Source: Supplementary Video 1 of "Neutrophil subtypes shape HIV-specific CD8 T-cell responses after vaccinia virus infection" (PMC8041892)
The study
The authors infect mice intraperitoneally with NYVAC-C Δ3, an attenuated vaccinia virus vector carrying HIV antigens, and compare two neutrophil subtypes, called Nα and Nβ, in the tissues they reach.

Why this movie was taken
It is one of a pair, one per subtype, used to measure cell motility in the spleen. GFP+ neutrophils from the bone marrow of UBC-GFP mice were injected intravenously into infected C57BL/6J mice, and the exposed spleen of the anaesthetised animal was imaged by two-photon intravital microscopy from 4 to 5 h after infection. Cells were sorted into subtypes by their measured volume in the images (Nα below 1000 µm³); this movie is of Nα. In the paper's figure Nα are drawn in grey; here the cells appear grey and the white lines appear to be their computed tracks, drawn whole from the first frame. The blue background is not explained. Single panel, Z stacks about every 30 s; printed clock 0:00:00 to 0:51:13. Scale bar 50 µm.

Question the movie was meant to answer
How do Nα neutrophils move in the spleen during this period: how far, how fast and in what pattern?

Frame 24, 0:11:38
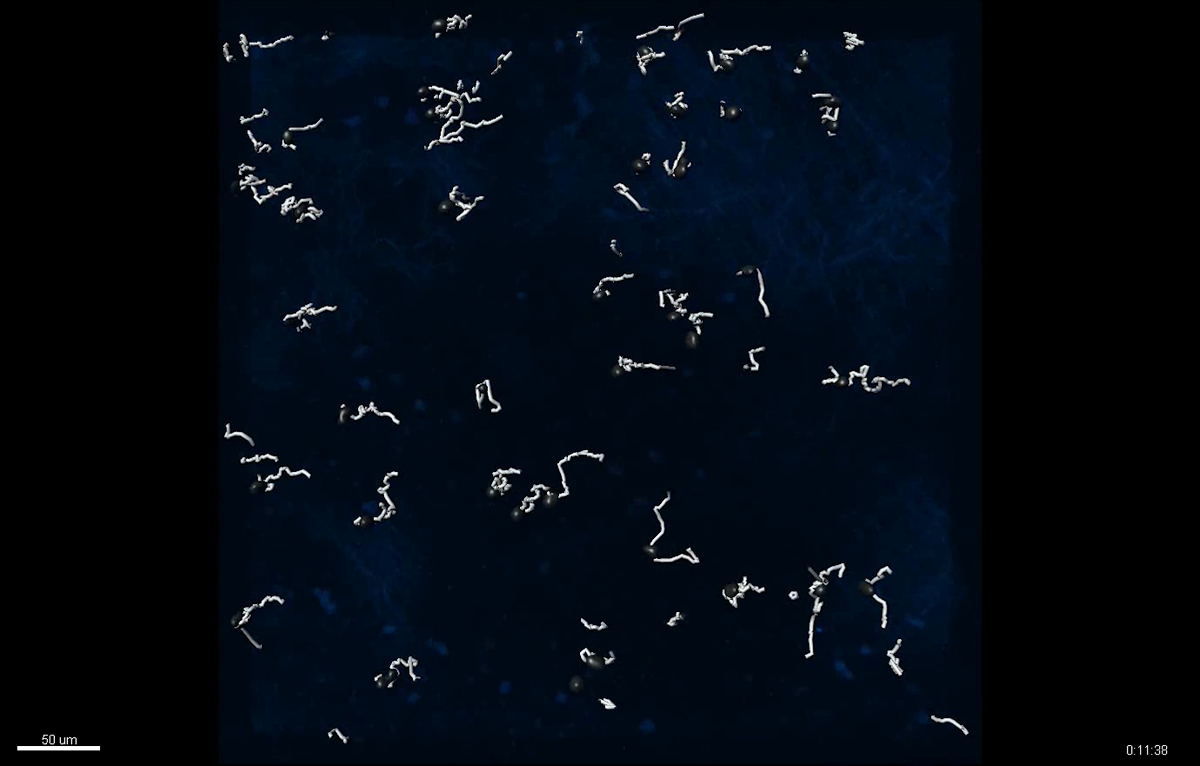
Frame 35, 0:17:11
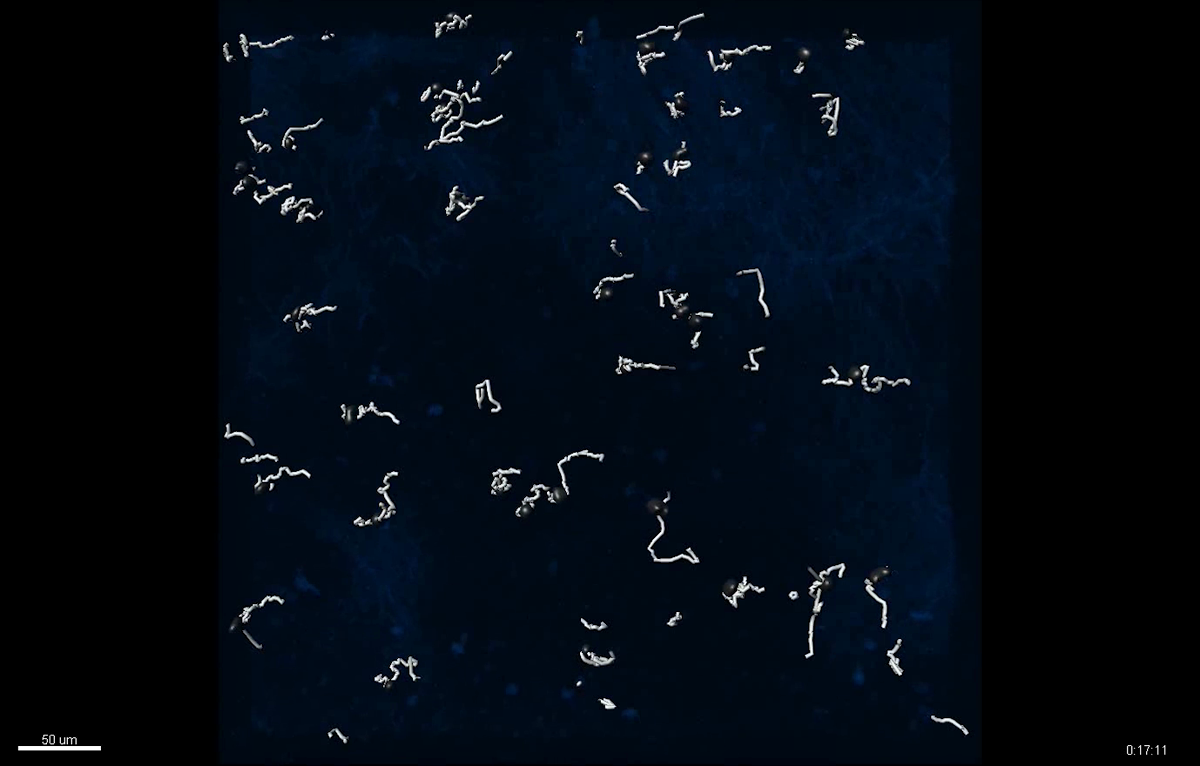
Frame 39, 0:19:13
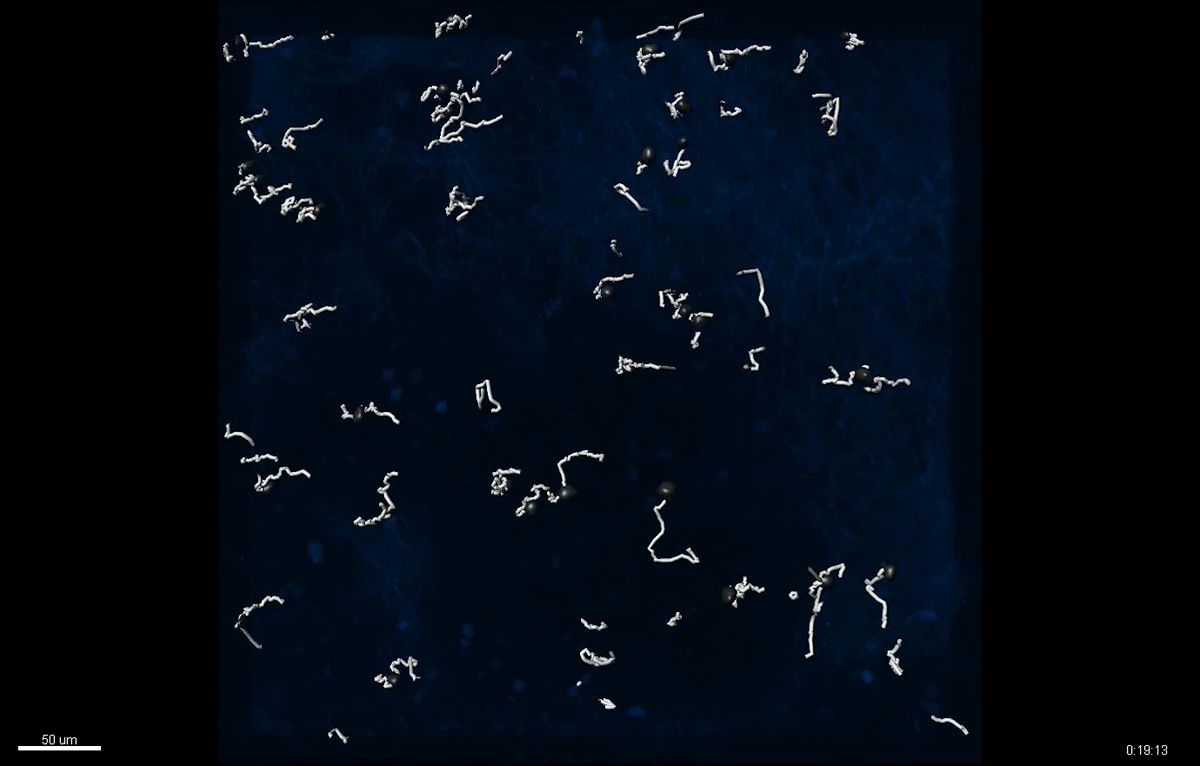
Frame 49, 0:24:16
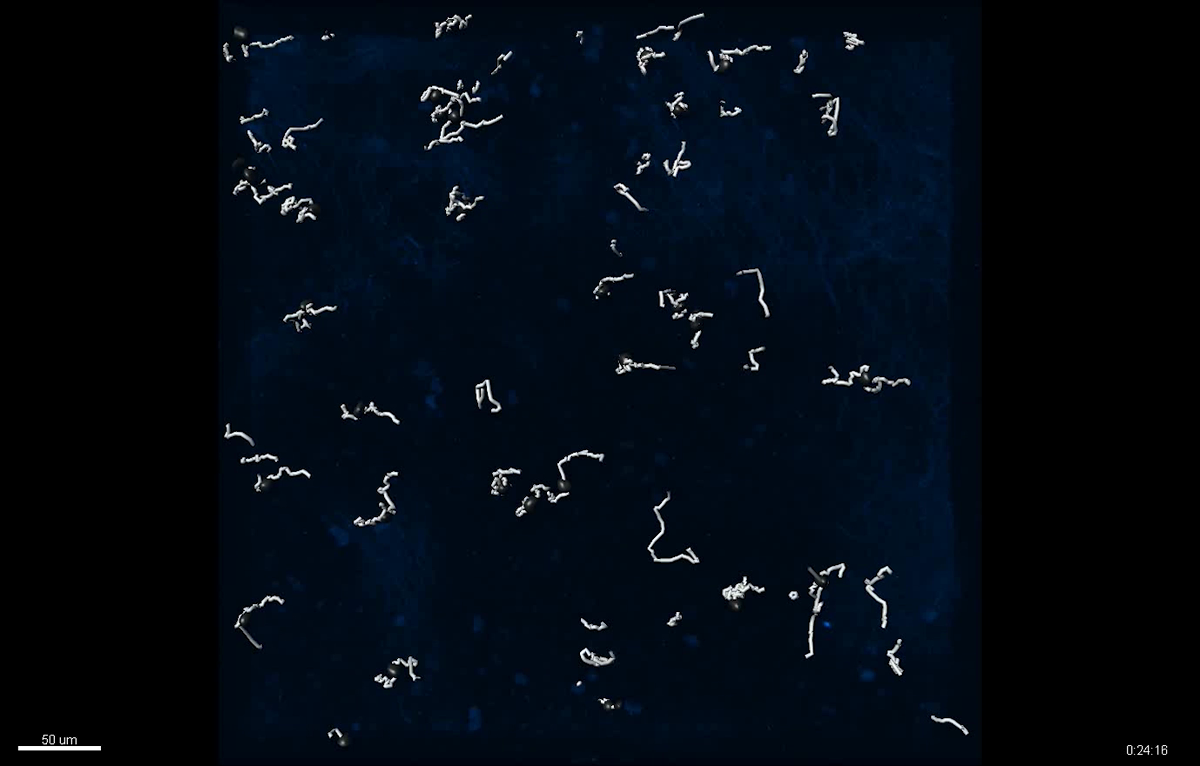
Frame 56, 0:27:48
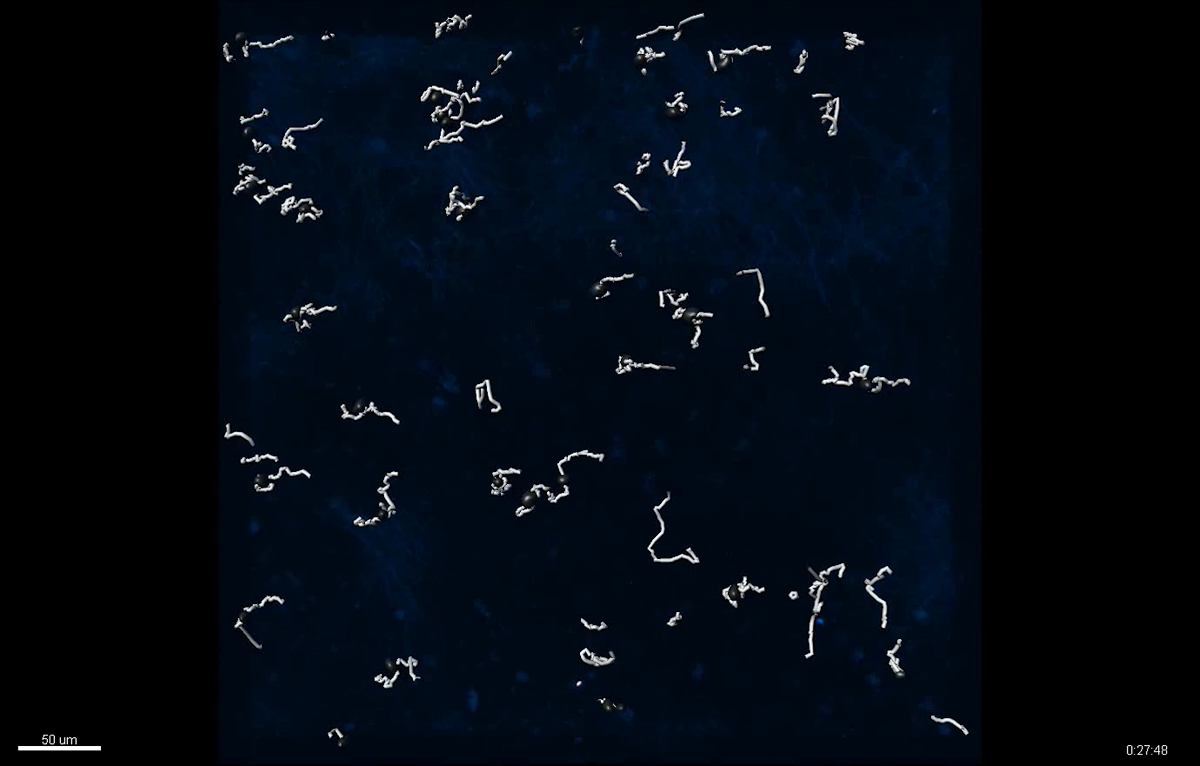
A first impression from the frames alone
Nα objects are replaced on the spot by Nβ objects, and merging two ordinary cells would be enough to cross the subtype cut-off. Comparison with the matching Nβ movie (earlier notes) shows Nα vanishing at 10:07, about 13:39, 14:10, 22:45 and 48:14 just as a larger Nβ object covers the same place. At 22:45 two flanking Nβ objects become one and cover the Nα between them. By geometry, 1000 µm³ is a sphere about 12.4 µm wide, while a 10 µm sphere is about 520 µm³. Two touching Nα-sized cells rendered as one surface would therefore reach the cut-off. Inference: some Nβ may be contact doublets, or one cell may change measured volume as it spreads or changes depth. Either would weaken the idea that these are two fixed motility classes. If the contacts are real, the switches also mark short neutrophil-neutrophil encounters that neither movie shows alone.

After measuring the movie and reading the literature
Some neutrophil subtype labels switch in place
In two pairs of spleen movies, 14 neutrophils labelled as one size type were redrawn as the other type in the next time step at the same place, and in 9 of the 14 the drawn bodies also joined or split with a neighbour, which suggests a tracking effect rather than cells changing type.

Neutrophils in an infected organ crowd and touch, and a one-colour microscope cannot easily tell two touching cells from one big cell. That matters when size defines the subtype. What could not be tested comes first: the movies are rendered surfaces, so per-frame volume and depth are hidden, and any cause below is inferred.

Videos 1 and 2 show small (Nα) and large (Nβ) neutrophils separately, but in the same spleen field at the same times, so they can be overlaid. The reader's observation holds at 5 of 5 quoted times. There are two more forward cases and three in reverse. By a strict criterion, 5 of 68 Nα track ends and 3 of 50 starts are hand-offs, against 0.9 and 0.6 expected (p about 0.005 and 0.02). Videos 3 and 4 are a second matched pair with 4 hand-offs in 73 ends and starts, against 0.1 expected (p=0.002). That makes 14 in all, a small minority of tracks.

In 9 of the 14, drawn bodies join or split. At frames 21 and 97 the area is close to, or somewhat above, the sum of the Nα and its Nβ neighbour, and at frame 80 a large body divides into one Nβ and one Nα. In Videos 3/4 a free Nα becomes one end of a green dumbbell. At frames 29-31 two separate green bodies, both Nα moments before, share one track. Since class is set by the mean volume of a whole track, a cell absorbed into another track would take its label at once.

Five of 14 do not fit clearly. At frames 28 and 99 area does not rise, and 3 of 6 measured forward switches had no Nβ edge within 12 µm beforehand. A plain track break with relabelling could explain these. At 22:45 the two Nβ were bridged in projection one frame before the Nα vanished. The reader's 'larger' successor and single 1000 µm³ cut-off are not general.

Merging and track switching at contacts is a documented tracking problem (PMC6049032, PMC11189170). New here is only its likely appearance as a subtype switch. The source passages read do not mention it, and Fig. 3b shows the two classes abutting. Flow cytometry with singlet gating defines the subtypes independently, so these movies do not undermine them. How far the motility comparison is affected was not measured. Raw per-frame volumes, or two donor colours, would settle it.

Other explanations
1. Track break and relabelling of one unmerged cell whose measured volume differs between fragments (spreading, depth, threshold). For: frames 28 and 99, no area rise, no near Nβ. Against: joined or split bodies in 9 of 14. About 0.22 as main cause; probably explains some.
2. Chance overlap in projection. Against: 0.9 expected against 5 ends, 0.1 against 4; one or two events could still be chance, including 46 and 95, where outlines already overlapped. About 0.07.
3. True conversion or swelling of Nα into Nβ. Against: complete in one 30 s frame, seen in both directions, no area rise at 28 and 99. About 0.03.
4. A separate Nβ arrives as the Nα leaves in depth. Against: at 28, 29, 97 and 37->39 the green body takes the last grey position without a visible approach. Depth unseen. About 0.03.
5. Misaligned movies: excluded by checks.

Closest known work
Nearest: PMC6049032 (opened), Leukocyte Tracking Database. Its Table 1 lists contact between same-coloured cells as giving 'Cells merged in a single object. Track interrupted or switched'. Same proposed mechanism; left as new is only that the label of a volume-defined neutrophil subtype changes with it, 14 times in two fields.
PMC11189170 (opened), neutrophil swarming tracking: clustered cells may be misidentified as one, so tracks end at clustering and restart after. Same problem; no subtype call.
PMC6881817 (opened), neutrophils after influenza vaccination: similar pipeline; contacts and plasticity said to hinder tracking, tracks curated. No volume classes.
PMC8041892: the source (opened). Searches 25-28, 36 and 37 (open titles and abstracts only) gave no test of doublets in image-based Nα/Nβ classes.

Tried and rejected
First grey-cell segmentation caught only highlights and was replaced in a check. The automatic list of 21 Nβ merges was checked by eye for 7: several were overlaps of still-distinct cells, so it is not used. The global search for off-track blob pairs gave one pair: uninformative. The contact-distance test was split, 3 of 6 near, and counts against a contact-only account. One script failed for memory and was rerun as 38. The reader's single 1000 µm³ cut-off is wrong per Methods (Nβ >1500). The sphere argument is only rough: segmented Nβ outlines have median diameter 10.4 µm, about 590 µm³ as a sphere, below 1500; axial blur or tight outlining may explain this (inference).

